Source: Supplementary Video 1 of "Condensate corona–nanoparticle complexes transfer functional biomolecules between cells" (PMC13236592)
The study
The authors give synthetic nanoparticles to cultured human cells, follow where the particles go after uptake by live-cell imaging, and analyse the particles' surface coating and their interactions with cells.

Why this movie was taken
It is one of three example movies comparing particle designs and cell types; this one uses plain commercial particles. Live A549 cells were given 100 nm carboxylated polystyrene nanoparticles. Red is CellMask Orange, described as a cell membrane stain; green is the fluorescent (FITC) nanoparticles. Single panel. A thin white line is drawn on the image; it is not explained, but is probably the software track of one particle. For this type of experiment the methods give a 10 min particle exposure, washing, about 20 min of staining and confocal imaging at 37 °C, about 3 s per frame. The printed clock instead runs from 0 to 1 min 15 s over 76 frames (about 1 s per frame), so the true interval is uncertain. Scale bar 5, presumably µm.

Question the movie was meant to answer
How do nanoparticles that cells have taken up move over time, and where do they go relative to the cell membrane?

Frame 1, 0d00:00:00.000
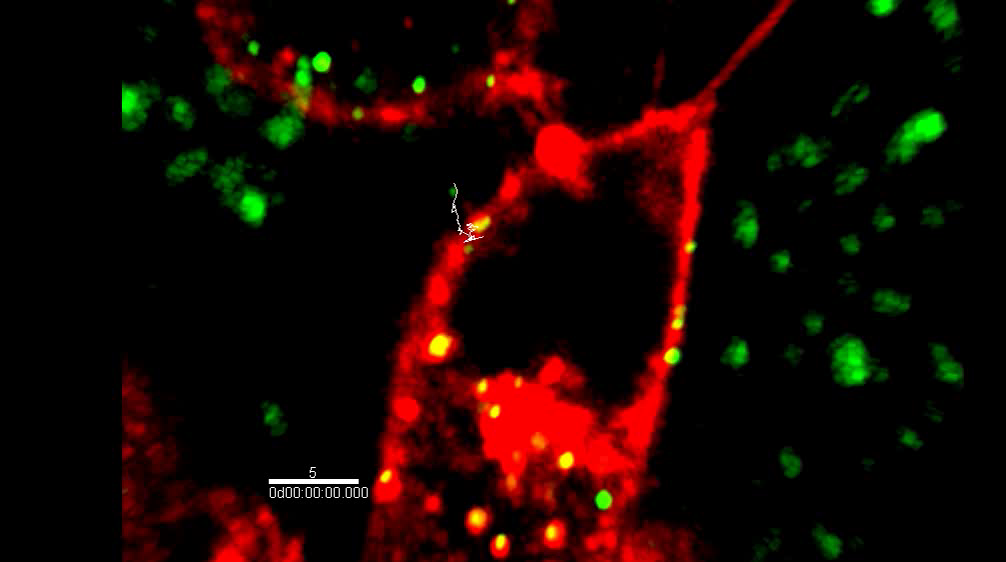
These are A549 cells, a human lung epithelial line, handling 100 nm carboxylated polystyrene particles. In other work, such particles acquire a protein coat in serum, adhere to the cell surface and enter by endocytosis. Endosomes then carry them along microtubules; in A549 cells they end up mainly in lysosomes [PMC9824409]. The movie asks how particles move and whether membrane accompanies them. CellMask inserts into the plasma membrane, but living cells internalise it, so it can also mark endocytic compartments.

The central cell already holds particles at several apparent stages. Some sit along its thin lateral border, bound or just inside; one confocal plane cannot separate these. Deeper in, particle signal fills CellMask-rimmed compartments about 1 µm across, as expected for endosomes. Dense CellMask-positive membrane beside a dark oval, probably the nucleus, suggests a perinuclear endocytic hub, and particles overlap it. Since single particles should appear as diffraction-limited spots, the larger signals are probably clusters.

Fainter, ragged patches lie in unstained areas on both sides, probably aggregates on the substrate, although weakly stained neighbouring cells cannot be excluded. The presumed track joins a fairly straight stretch outside the stained border to a tangle at it, with a faint particle near its outer end. This could record confinement at the border joined to directed movement toward it or away from it; one frame shows no direction.

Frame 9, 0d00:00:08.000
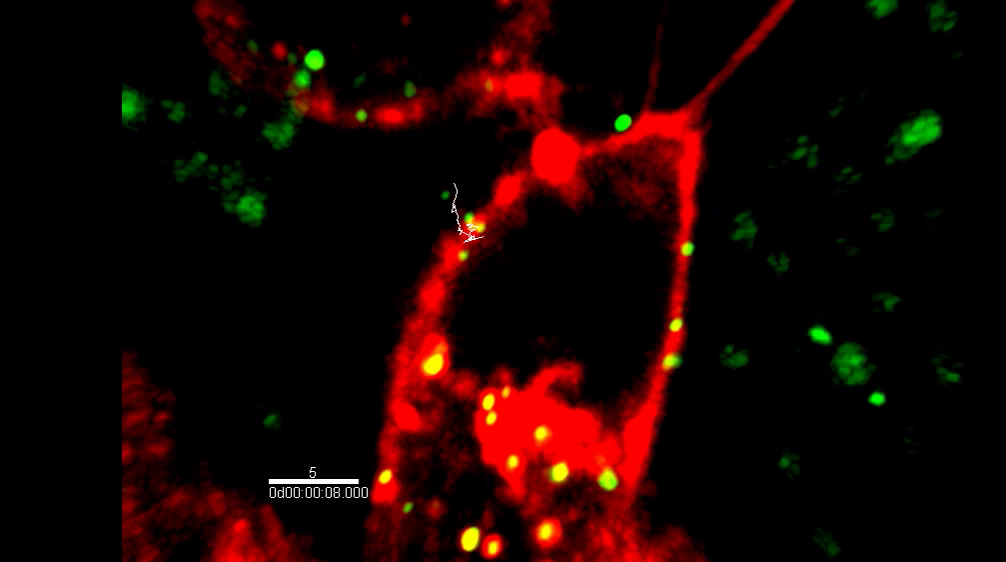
Most internalised particles are held locally rather than travelling far: over 8 s, those at the hub and along the lateral border stay put or shift by about 1 µm or less. In the large CellMask-rimmed endosome on the nuclear side of the border, the particle signal becomes two-lobed, elongates, then compacts toward one end. The contents are probably rearranging, or a second vesicle is docking. A particle-bearing spot also appears beside the hub and closes on one already there until they cannot be separated, possibly tethering or fusion. The hub's edge over the nucleus carries a hooked membrane lobe. It is already visible at 1 s, in the section where the outside patches are brightest, so its apparent lengthening by 8 s probably follows focus rather than tubulation.

The patches outside dim and partly recover together while holding position, so focus is shifting; this favours substrate aggregates and makes brightness changes unreliable. By contrast, a particle without CellMask appears beside the upper border and moves nearly 2 µm between frames, probably diffusing freely or loosely attached, though transport in an unstained neighbour remains possible. The particle near the presumed track's outer end holds its position.

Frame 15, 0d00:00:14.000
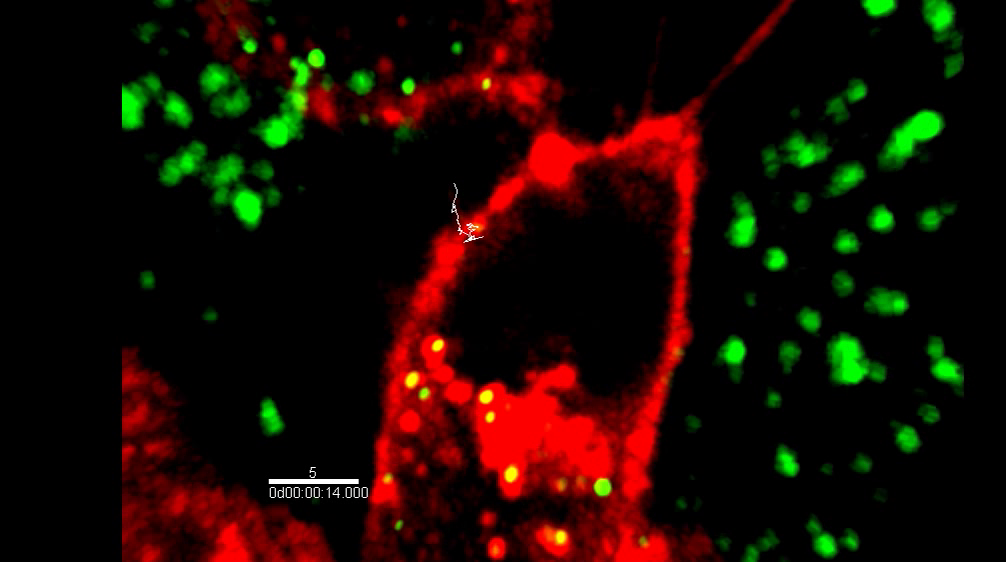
The cell is now separating and redistributing part of its particle cargo. Between 9 and 14 s, the bright endosome beside the lateral border resolves into two, then three particle-bearing spots about 1-2 µm apart. One stays in a CellMask-rimmed compartment, so fission or undocking of adjacent vesicles now seems more likely than the fusion considered earlier. Along the opposite border, one particle barely moves until 11 s, then steps nearly 2 µm along the membrane toward the hub's level, while a fainter neighbour stays put. This stop-and-go motion fits motor-driven transport just inside the cell, although sliding on the surface is possible. Below the hub, a large particle-bearing vesicle drifts steadily out of view.

At 14 s, the patches outside brighten and compact together as the border particles fade. That is a focal jump, not uptake or release. The patches' raggedness was therefore at least partly defocus; they share another height, probably the substrate, though neighbouring cells remain possible.

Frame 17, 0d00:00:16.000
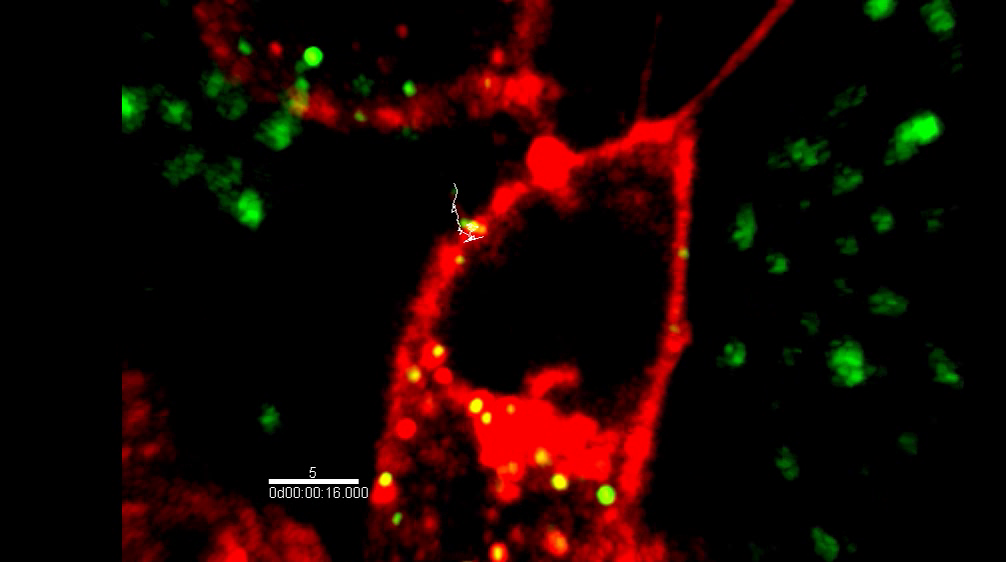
The cell is mostly holding its cargo in place, with short local movements rather than long runs. As the outside patches dim again, several border particles return at fixed positions, including one midway along the border facing the large patch field. They had dropped out of focus, so their reappearance is not fresh uptake. A lower particle on that border is visible at 15 s but gone at 16 s; whether it moved inward or left the plane is unclear.

At the hub, the paired particles nearest the lateral border shift together by up to about 0.7 µm, probably jostling of tethered endosomes. One particle at the hub's lower edge fades as another about 3 µm away brightens, more likely a focal swap than transport. The membrane hook persists, which supports a real tubule or lobe.

One of the three spots from the earlier separation disappears by 15 s, so lasting fission remains unproven. At the track's tangle, particle signal strengthens over CellMask, as expected for border confinement, but arrival and refocusing cannot be separated.

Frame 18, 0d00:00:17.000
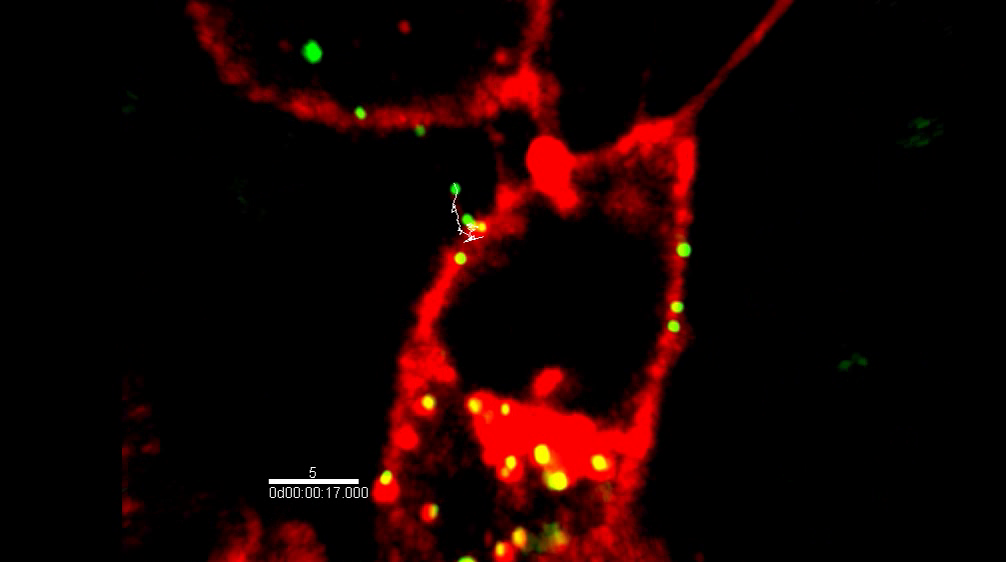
The cell's particle cargo probably moved little; this second mainly shows it in a different optical section. The patches outside nearly vanish while border particles sharpen into compact spots at almost unchanged positions, including two about 1 µm apart on the border facing the large patch field. This further supports a different height for the patches, and the border spots are not fresh uptake.

The section clarifies the presumed track: one particle sits at its outer end while two adjoin the tangle, one overlapping CellMask. The stronger signal there at 16 s therefore need not mean that the outer particle had arrived.

At the hub, several particles persist within CellMask-rich membrane, consistent with retained endosomes. A CellMask-poor particle below it disappears as a CellMask-overlapping one appears nearly 2 µm away; a focal swap is likelier than entry, though movement is possible. The membrane hook shrinks to a stub, so retraction cannot be separated from refocusing.

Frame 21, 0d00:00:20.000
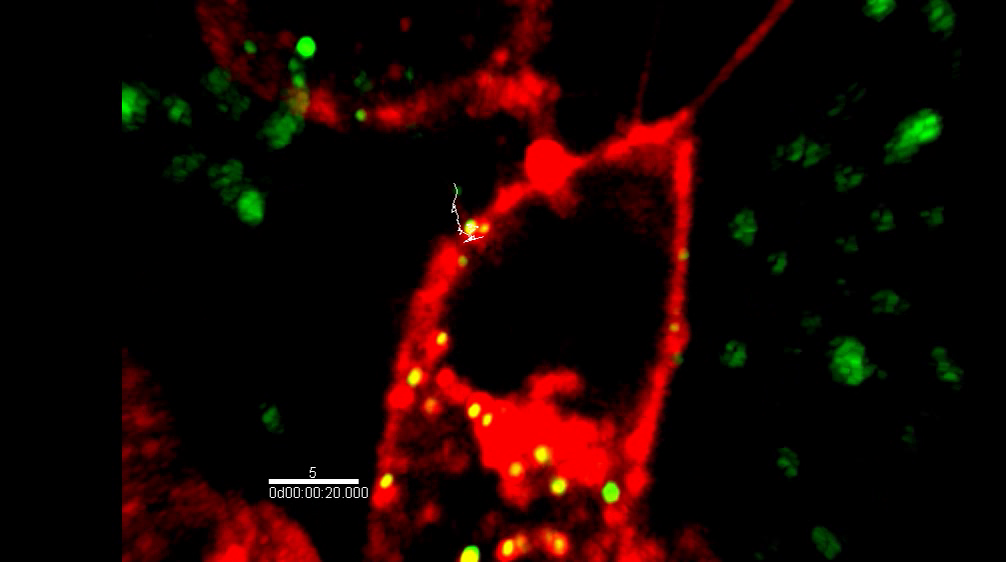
The cell probably moved its cargo little here; between 18 and 19 s a focal jump reveals a different layer of the same endocytic population. The outside patches return as border particles fade in place. A neighbouring cell's stained area broadens and a thin membrane protrusion becomes longer, fitting a section nearer the substrate.

At the hub's edge nearest the lateral border, two endosomal particles seem to converge. However, a dim third particle between them brightens as one partner fades, so this is mostly a focal swap. A similar swap probably explains the apparent exit at the opposite lower edge, where a faint remnant stays behind. The hub's hook returns with this section, so its earlier shrinkage was probably refocusing rather than retraction.

At the tangle, one particle shifts about 0.4 µm and now overlaps CellMask; closer membrane association is possible, but the changed section could produce it. The outer particle fades without approaching.

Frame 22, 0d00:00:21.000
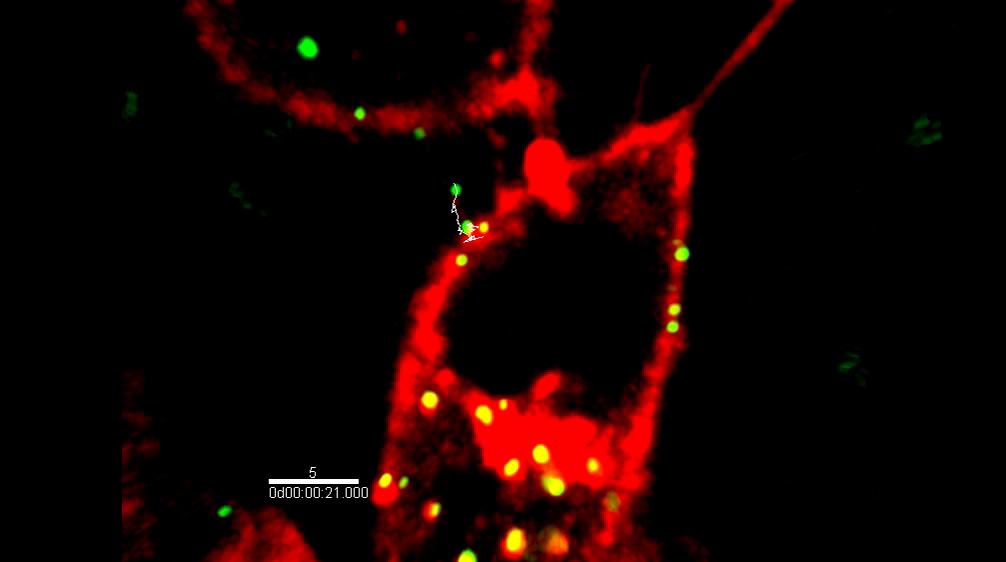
The cell's cargo probably moved little; the optical section has jumped back to the layer seen at 17 s. The outside patches almost vanish, both neighbouring cells lose stained area, and border particles brighten in place. The hub's hook shrinks to a stub again, so these changes in its length track focus.

Several particle-bearing endosomes in the CellMask-rich hub keep nearly the same positions across the jump, which is the best evidence here for perinuclear retention. Two particles along the lateral border disappear while a dim one deeper in the cytoplasm brightens, more likely a layer swap than inward transport. The paired particles at the hub's edge give way to one larger spot plus a small new one; merging is possible, but so is a different endosome coming into focus.

At the tangle, the particle that overlapped CellMask at 20 s now shows little overlap after a shift of about 0.3 µm, so that closer membrane association was probably a focus effect. The outer particle brightens without approaching.

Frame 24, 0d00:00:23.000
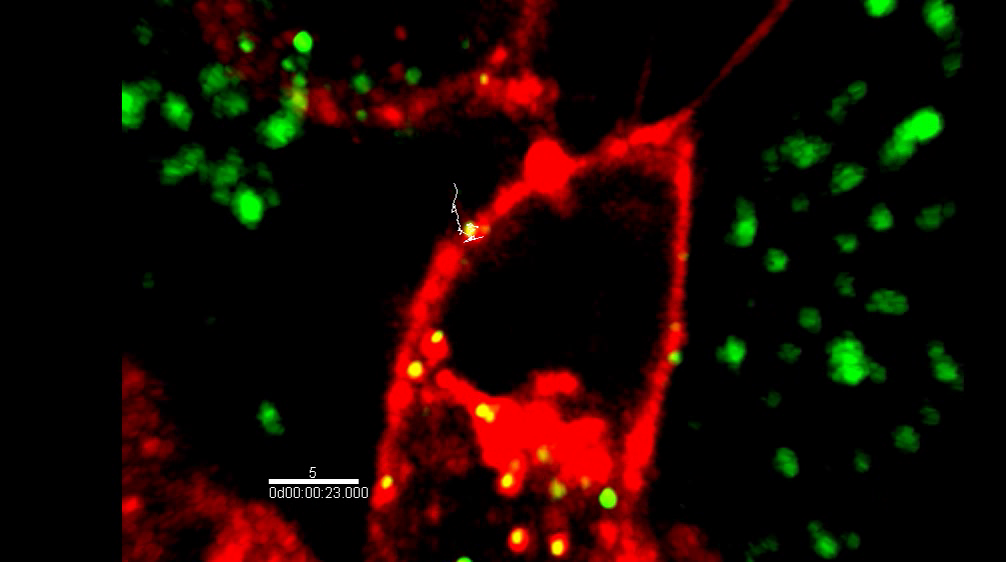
The cell again shows a different layer of mostly stationary cargo, and this slower focal shift exposes the swaps. Near the lateral border, one particle-bearing endosome dims in place while two others, in CellMask-rich compartments about 2-4 µm away, brighten. All three are visible together at 22 s, so no single endosome made the trip. On the opposite border, a lower particle likewise appears before the particle above it fades, ruling out a slide between those positions.

At the hub's edge, a close doublet replaces the larger spot, so the merging I allowed at 21 s is now less likely. Two endosomes below the hub persist within about 0.4 µm, each with a compact particle signal inside a wider CellMask-positive body, supporting enclosed cargo.

The tangle particle regains CellMask overlap after shifting only about 0.2 µm, as it did in this layer at 20 s. The outer particle fades in place without approaching, so the movie still shows no arrival at the border.

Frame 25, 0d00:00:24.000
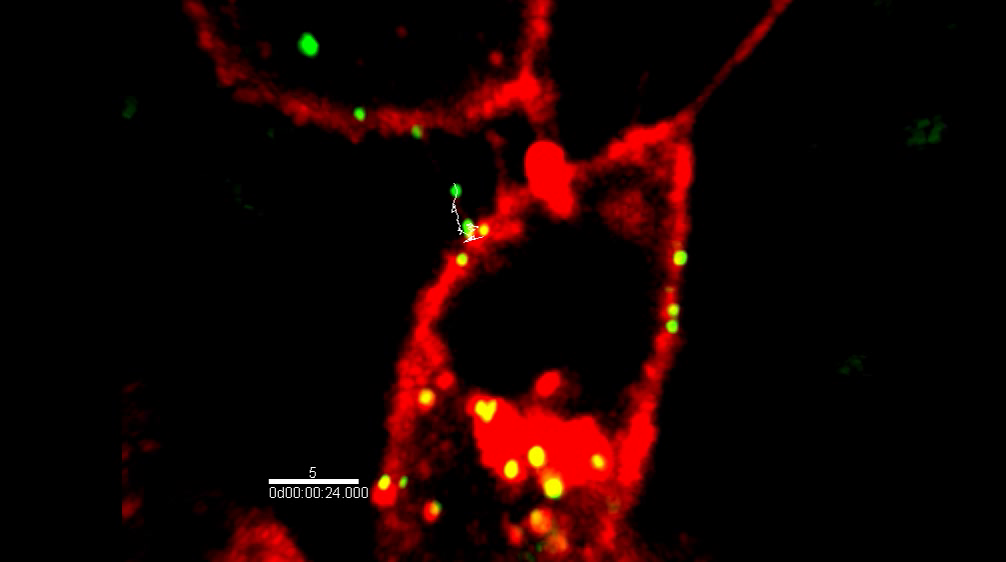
The cell's cargo probably moved little; the optical section has jumped back to the layer seen at 17 and 21 s. The outside patches almost vanish, while an upper particle on the border facing the large patch field brightens in place and the close pair below it returns. The hub-edge doublet persists through this jump within about 0.3 µm, so it is probably two neighbouring endosomes held together, again arguing against completed merging. The two endosomes below the hub dim within about 0.4 µm of their places while a third signal appears between them, so they probably left focus rather than their position.

This layer adds a clue to the presumed track. A very faint CellMask-positive thread seems to run from near a particle at the upper neighbour's border, past the outer particle, to the tangle. If real, it could be a filopodium or intercellular bridge holding that particle, making free diffusion less likely there. The outer particle brightens at the track's end without advancing, so transport along the thread remains a guess.

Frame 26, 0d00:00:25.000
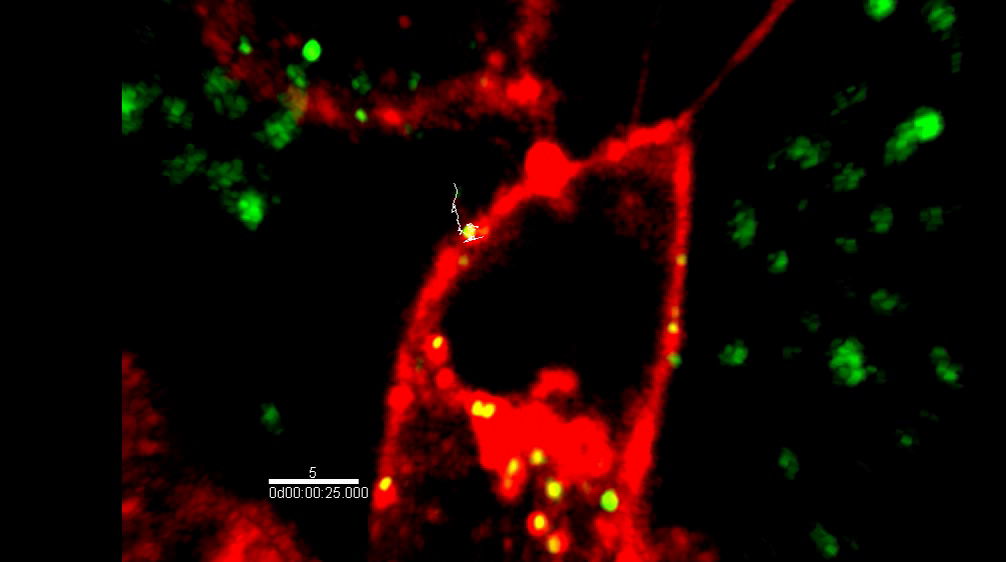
The hub is holding much of its cargo through another focal jump, in which the outside patches return and border particles mostly dim in place. Three particle-bearing endosomes along its lower side stay within about 0.3 µm, and the hub-edge doublet persists with its lobes clearer. This strengthens the case for perinuclear retention and against completed merging.

Below the hub, two of the three signals present at 24 s sharpen within about 0.4 µm of their places while the third drops out of view. One of the two endosomes seen there at 23 s is thus retained; the other is lost to focus or movement. The hub's lower-right particle nearly disappears as a CellMask-poor particle about 2 µm away brightens, but a dim signal was already there, favouring a layer swap over export. The leftmost lower endosome now looks elongated within a CellMask-rich lobe; budding or a neighbouring vesicle in focus are both possible.

At the tangle, a particle again overlaps CellMask in this layer. The outer particle and presumed thread fade together, so neither bridging nor transport gains support.

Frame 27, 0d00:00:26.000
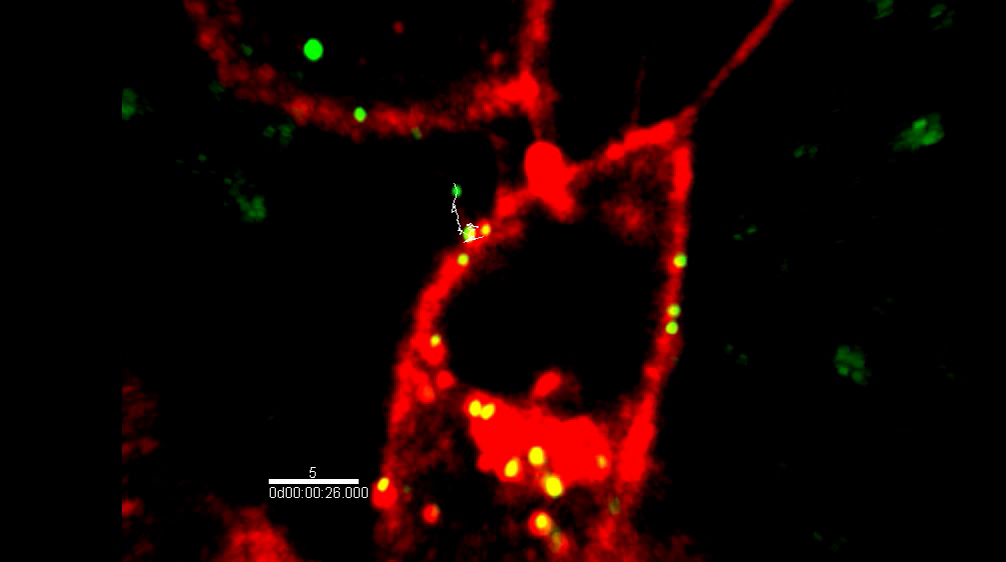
The cell keeps its perinuclear cargo in place through another focal jump, back to the layer seen at 17, 21 and 24 s, in which the outside patches fade and border particles sharpen where they were. The hub-edge doublet and three lower endosomes stay within about 0.3 µm, although only one second separates the frames. Two particles near the lateral border also persist, each at one end of a wider CellMask-positive body, consistent with cargo inside or docked to an endosome.

The elongated lower endosome now shows one compact particle signal and its CellMask lobe is gone, so a neighbouring vesicle at another height is likelier than the budding I considered. The CellMask-poor particle at the hub's lower right dims nearly in place while a different one appears inside the hub, again a layer swap.

At the tangle, a dim signal brightens into a second, CellMask-overlapping particle beside the first. The outer particle reappears at its old position, so it has still not approached the border.

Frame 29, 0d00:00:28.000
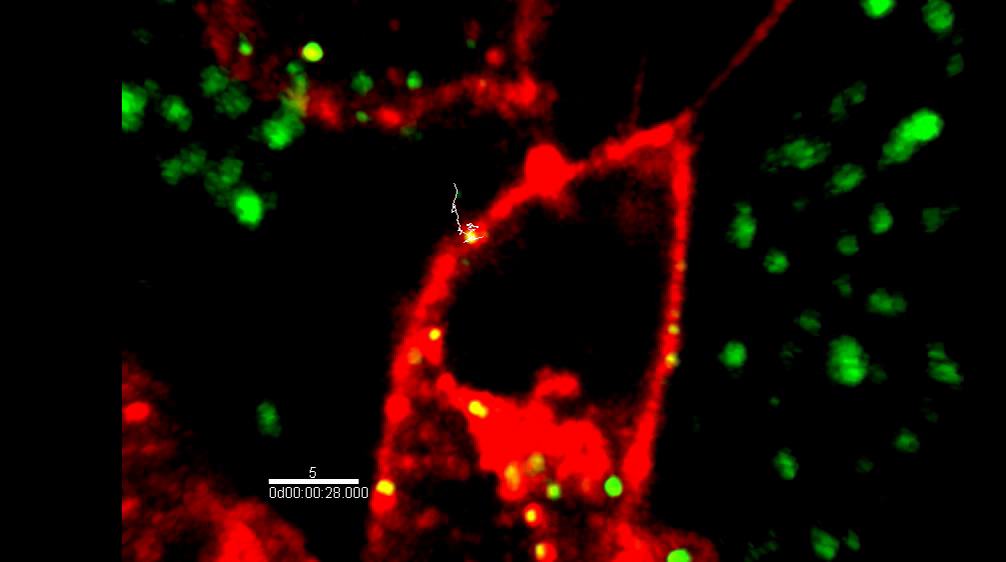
The cell still retains most of its endosomal cargo while focus shifts more gradually toward the substrate: patches outside brighten in place and both neighbours' stained areas spread. The hub-edge doublet persists, though its lobes are closer; a dim third particle seen at 27 s is gone by 28 s, so merging is unsupported. The three lower hub particles dim almost in place. One loses CellMask overlap as a large particle in the upper neighbour gains it, so overlap in a single frame cannot show membrane entry or exit.

The clearest candidate for movement is the CellMask-poor particle at the hub's lower right, which advances about 0.7 then 0.4 µm along the gap beside the hub while brightening. Short-range transport is possible, but a swap between overlapping particles is not excluded. Below the hub, two CellMask-rimmed endosomes hold until 27 s, then apparently shift about 1 µm in different directions, or are replaced by neighbours.

The outer particle near the line's end fades without approaching.

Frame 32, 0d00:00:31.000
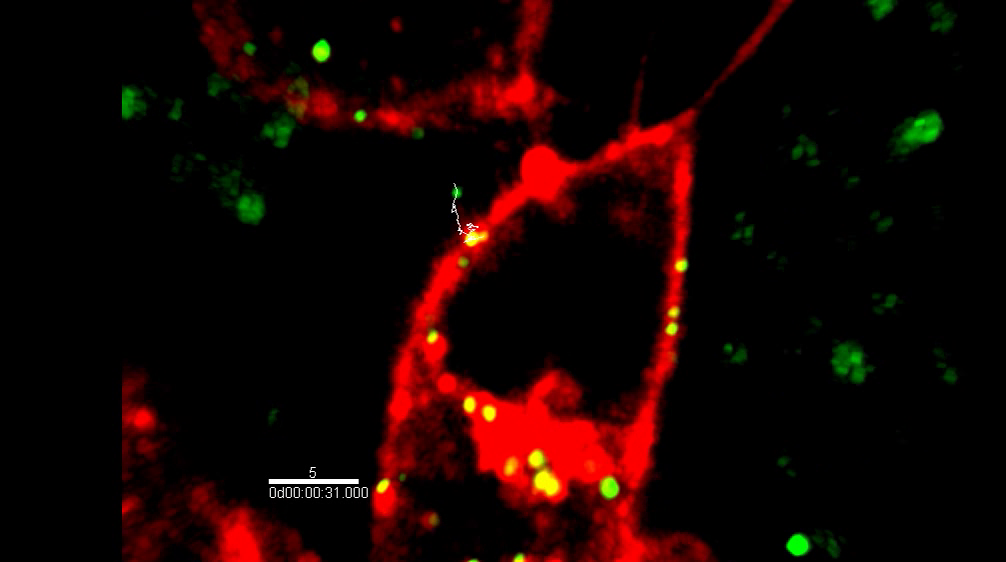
The clearest movement now is between two endosomes at the hub's edge: the doublet that stayed together through earlier focal jumps separates stepwise from about 0.5 to 1.2 µm over 3 s. Both particle signals persist in every frame, so these are still separate compartments. A loosening tether, motor pulling or a concurrent focal shift could each open the gap.

At the hub's lower side, a CellMask-rimmed endosome seems to approach between 28 and 29 s; by 30-31 s a bright, two-lobed cluster sits there. A dim particle was already at that spot, so docking and refocusing both remain possible. The lower-right particle that had been advancing now stays within about 0.3 µm, suggesting a pause.

Fading outside patches and border particles brightening in place indicate the changed section. Bright CellMask-poor particles appear briefly outside the cell, probably diffusing in medium. The outer particle near the line's end reappears without approaching.

